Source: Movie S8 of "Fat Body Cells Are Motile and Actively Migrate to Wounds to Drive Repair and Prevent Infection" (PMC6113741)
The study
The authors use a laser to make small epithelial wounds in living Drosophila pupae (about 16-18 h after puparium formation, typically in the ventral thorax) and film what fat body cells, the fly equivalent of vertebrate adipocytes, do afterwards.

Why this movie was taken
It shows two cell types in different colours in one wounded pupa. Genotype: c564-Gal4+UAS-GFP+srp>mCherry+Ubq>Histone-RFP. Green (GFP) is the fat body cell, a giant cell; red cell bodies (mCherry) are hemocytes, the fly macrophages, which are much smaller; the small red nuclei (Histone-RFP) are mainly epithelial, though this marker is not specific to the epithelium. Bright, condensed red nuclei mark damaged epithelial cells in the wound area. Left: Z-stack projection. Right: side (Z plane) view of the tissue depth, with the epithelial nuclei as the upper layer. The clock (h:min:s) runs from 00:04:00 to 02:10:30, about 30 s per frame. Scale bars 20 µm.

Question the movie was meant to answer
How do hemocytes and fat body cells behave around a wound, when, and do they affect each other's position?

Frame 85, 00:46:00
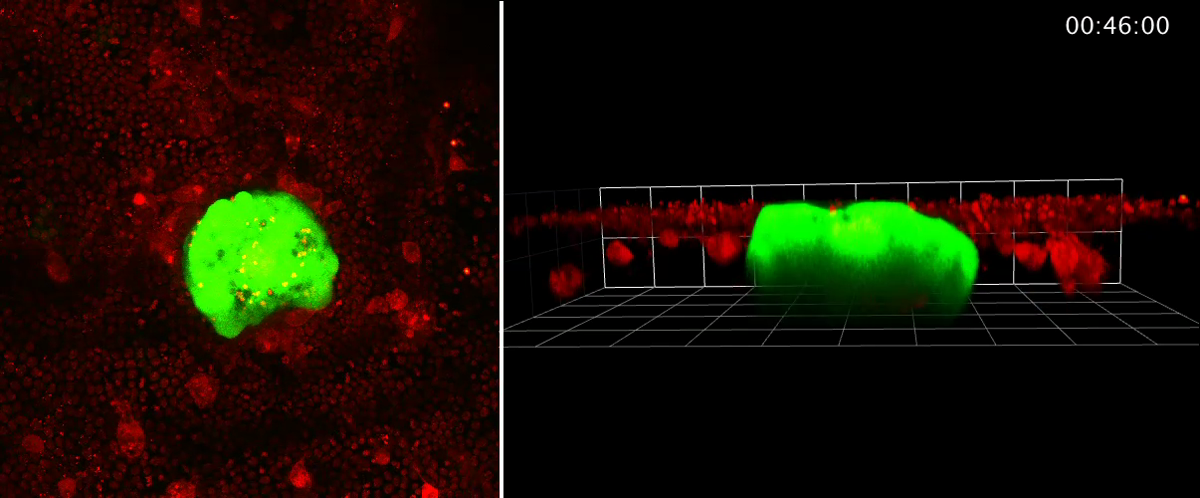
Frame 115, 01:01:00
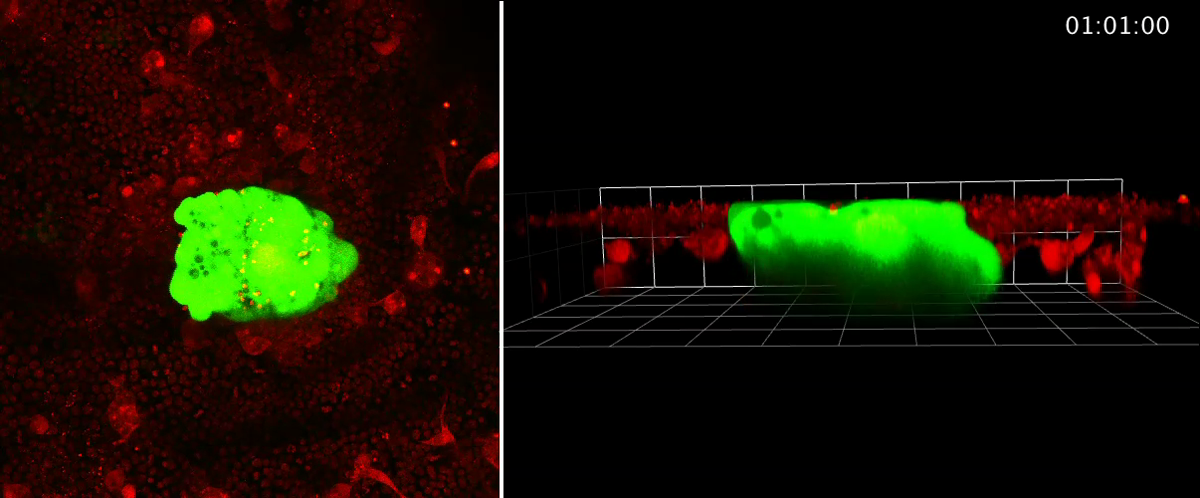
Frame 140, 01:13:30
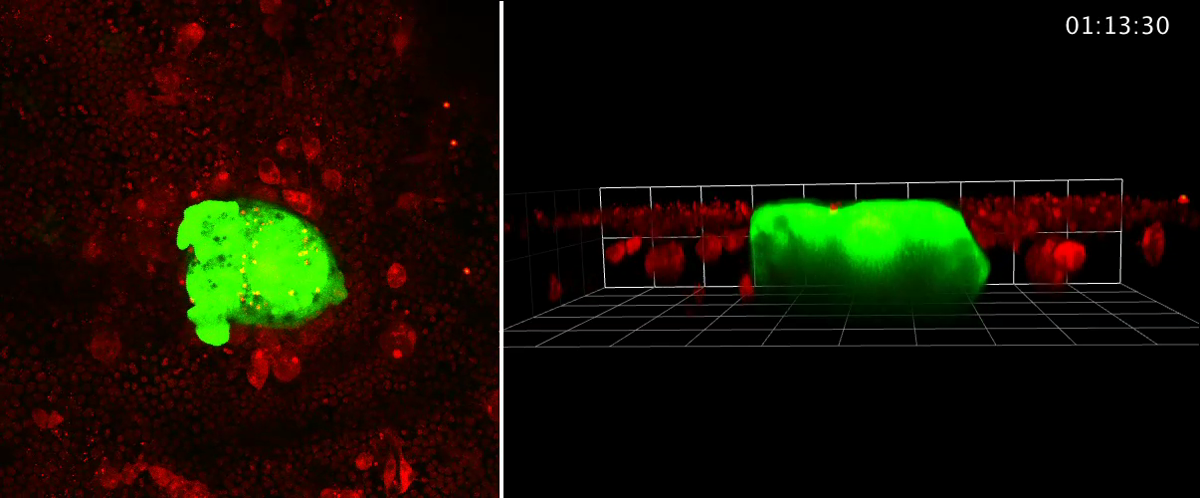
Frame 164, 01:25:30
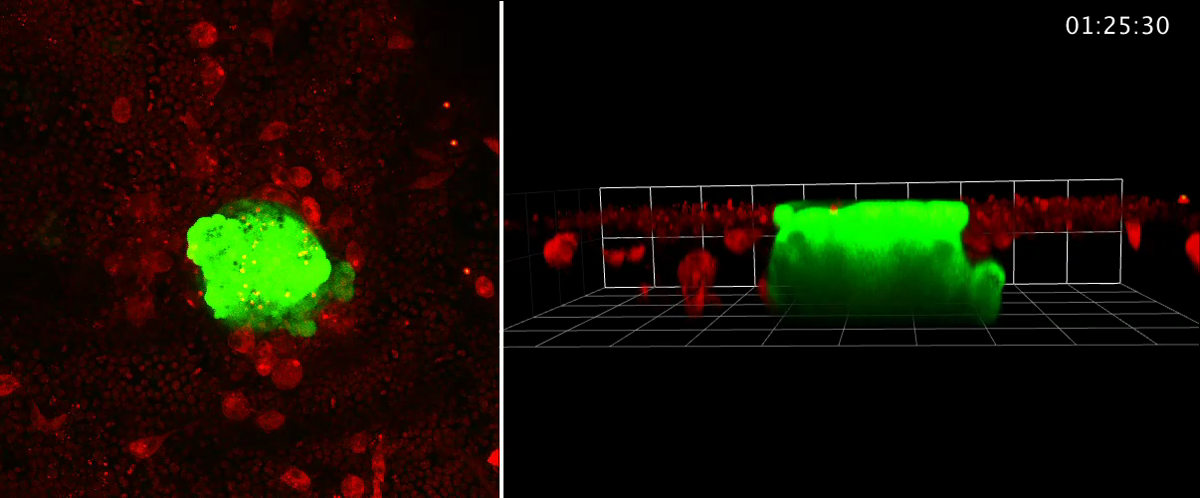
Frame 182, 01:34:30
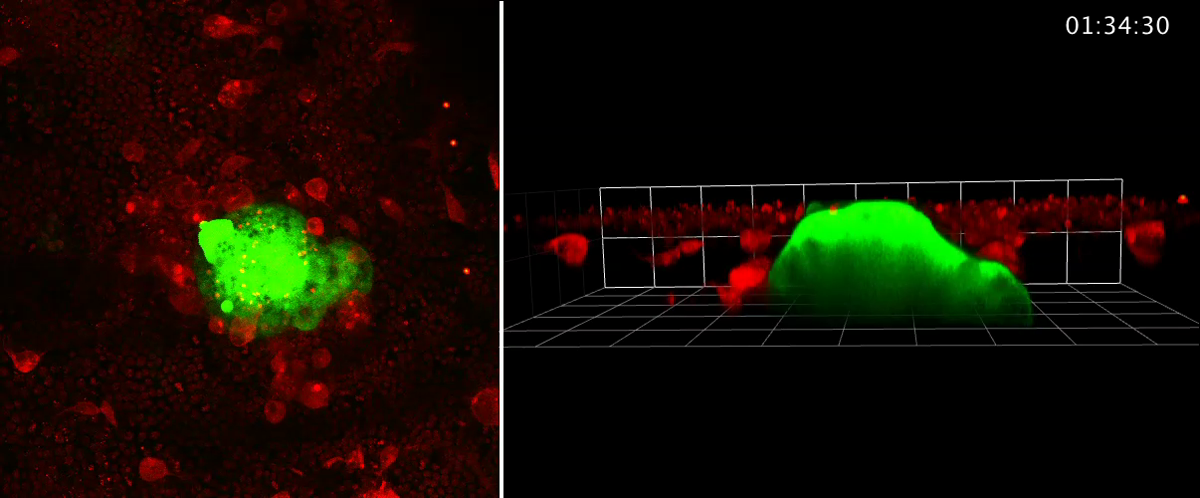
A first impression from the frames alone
The cap may be a rivet-like plug pushed into or through the epithelial hole, rather than a cell pressed flat underneath. Seen: in side view the brightest GFP reaches up into the nuclear layer and about to its top. At 01:19:30-01:25:30 a wide rim overhangs a narrower, dimmer body, and at 01:27:00 a bright knob projects sideways within the nuclear-layer level. From above, the rear-side lobes have sharp, scalloped edges, appear to extend beyond the original wound, and show no obvious healthy nuclei over them. Inference: the cell could herniate through the gap and spread between the epithelium and the overlying cuticle, or wedge among the epithelial cells. That would be a mechanical plug and could explain the stable position, the overhang and the difficult release. Saturated GFP, projection and axial blur could give the same appearance, so the geometry is open.

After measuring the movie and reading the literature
Fat cell pushes up into the skin hole
A giant fly fat cell does not just press against a skin wound from below but pushes up into the hole, sometimes with a small overhanging lip; the source paper already draws and describes this plugging, and whether the lip holds the cell in place is untested.

The file has no membrane or cuticle label, and saturated green hides dim nuclei, so where the lobes lie relative to the epithelium cannot be decided here. Nor can any holding role be tested.

What can be seen is that this fat body cell enters the hole. In side view its top rises into the nuclear layer by frame 73 and stays at rows 198-200 to frame 201, while its width at that level grows and then shrinks. That is how a soft cell spreading under a stiff ceiling would look; that the ceiling is cuticle is inference. In 5 of 5 other side-view recordings a fat body cell at the wound also reaches into the nuclear layer, though by a narrow tip in one.

The overhanging rim is weaker than described. At the most cautious threshold it reaches 10 px (3.7 um) in 13 of 95 frames of the window and in none of 60 earlier frames. It appears in 35 of 95 at a high threshold, so fading with depth exaggerates it. Some frames in the reported interval, such as 152, have almost none, and deeper down the cell is as wide as the rim or wider. The knob at frame 167 is real, about 7 um, and gone by frame 170, as a bleb would be. Between 27 and 40% of the bright cap lies outside the first damage zone, but that zone is not the later wound edge.

Elsewhere an outward lip is clear in 2 of 5 recordings, slight in 1 and not seen in 2. In Movie S5 Fascin signal spreads past the wound margin, with the caution that the stack may end there. In the large-wound clip of Movie S2 a thin green layer lies at or above the nuclei. Against a general lip, Figure 4D appears to show the cell mostly within the wound margin, and the sections of Figure 5B-C show no long flange.

The source paper already contains the main point. It describes cells 'wedged into the wound gap' with protrusions that 'reached around and out of the wound margin'. The schematics of Figures 1B and 4E draw the cell filling the hole up to the cuticle, and Figure 5A shows a cap much like this one. Figure S3 shows this movie without the overhang window.

What is left is a lip that acts as a rivet. The rim narrows gradually before the cell drops, which gives no sign of a difficult release. The finding is largely a rereading of the published plug.

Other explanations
(1) Rendering only (saturation, axial blur, depth attenuation). For: overhang count depends on threshold (13, 17, 35 of 95), 42-68% saturation. Against: still present at threshold 60, where it would be smallest, and 0 of 60 earlier frames; knob comes and goes within 3 min. About 25% as the full explanation of the rim here. (2) The wound enlarged and the lobes fill a wider hole, no lip. Hole edge unlabelled; compatible with the plug; about 25%. (3) Lobes wedge among or under neighbouring epithelial cells; not excluded, about 20% (can coexist). (4) Cell flat beneath intact epithelium: top within the nuclear layer in this cell and 5 of 5 recordings, sections in Fig 5B-C; under 5%. (5) Rivet-like anchor that delays release: untested, and what is seen goes against it, since width falls from 214 to 46 px before the cell drops.

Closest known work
PMC6113741 (source, opened): same cells, same plug, blebs and protrusions out of the wound margin. Left as new: only the intermittent overhang in this one movie and the untested idea that it holds the cell. PMC12148041 (opened at passages): same cells swimming without wounds, no lamellipodia and rare blebs; no plug geometry in the passages read. PMC479041 (abstract only, not opened): larval puncture wounds form a plug, then a scab; fat body cells not mentioned in the abstract.

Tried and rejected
Nuclei over the lobes in the red channel: no power; lobe texture persistence 0.18-0.53 against 0.70-0.86 in epithelium could be clipping. First damage zone as hole edge: proxy only. My earlier statement that frames 156-164 show 11-18 px at every threshold was wrong: frame 156 is 5 px at threshold 60, and a full count gives 13 of 95 frames. Top-green versus top-red rows in S2 and S5 are affected by tissue tilt. First script failed on a missing module. Searches for closer plug-geometry papers found none.

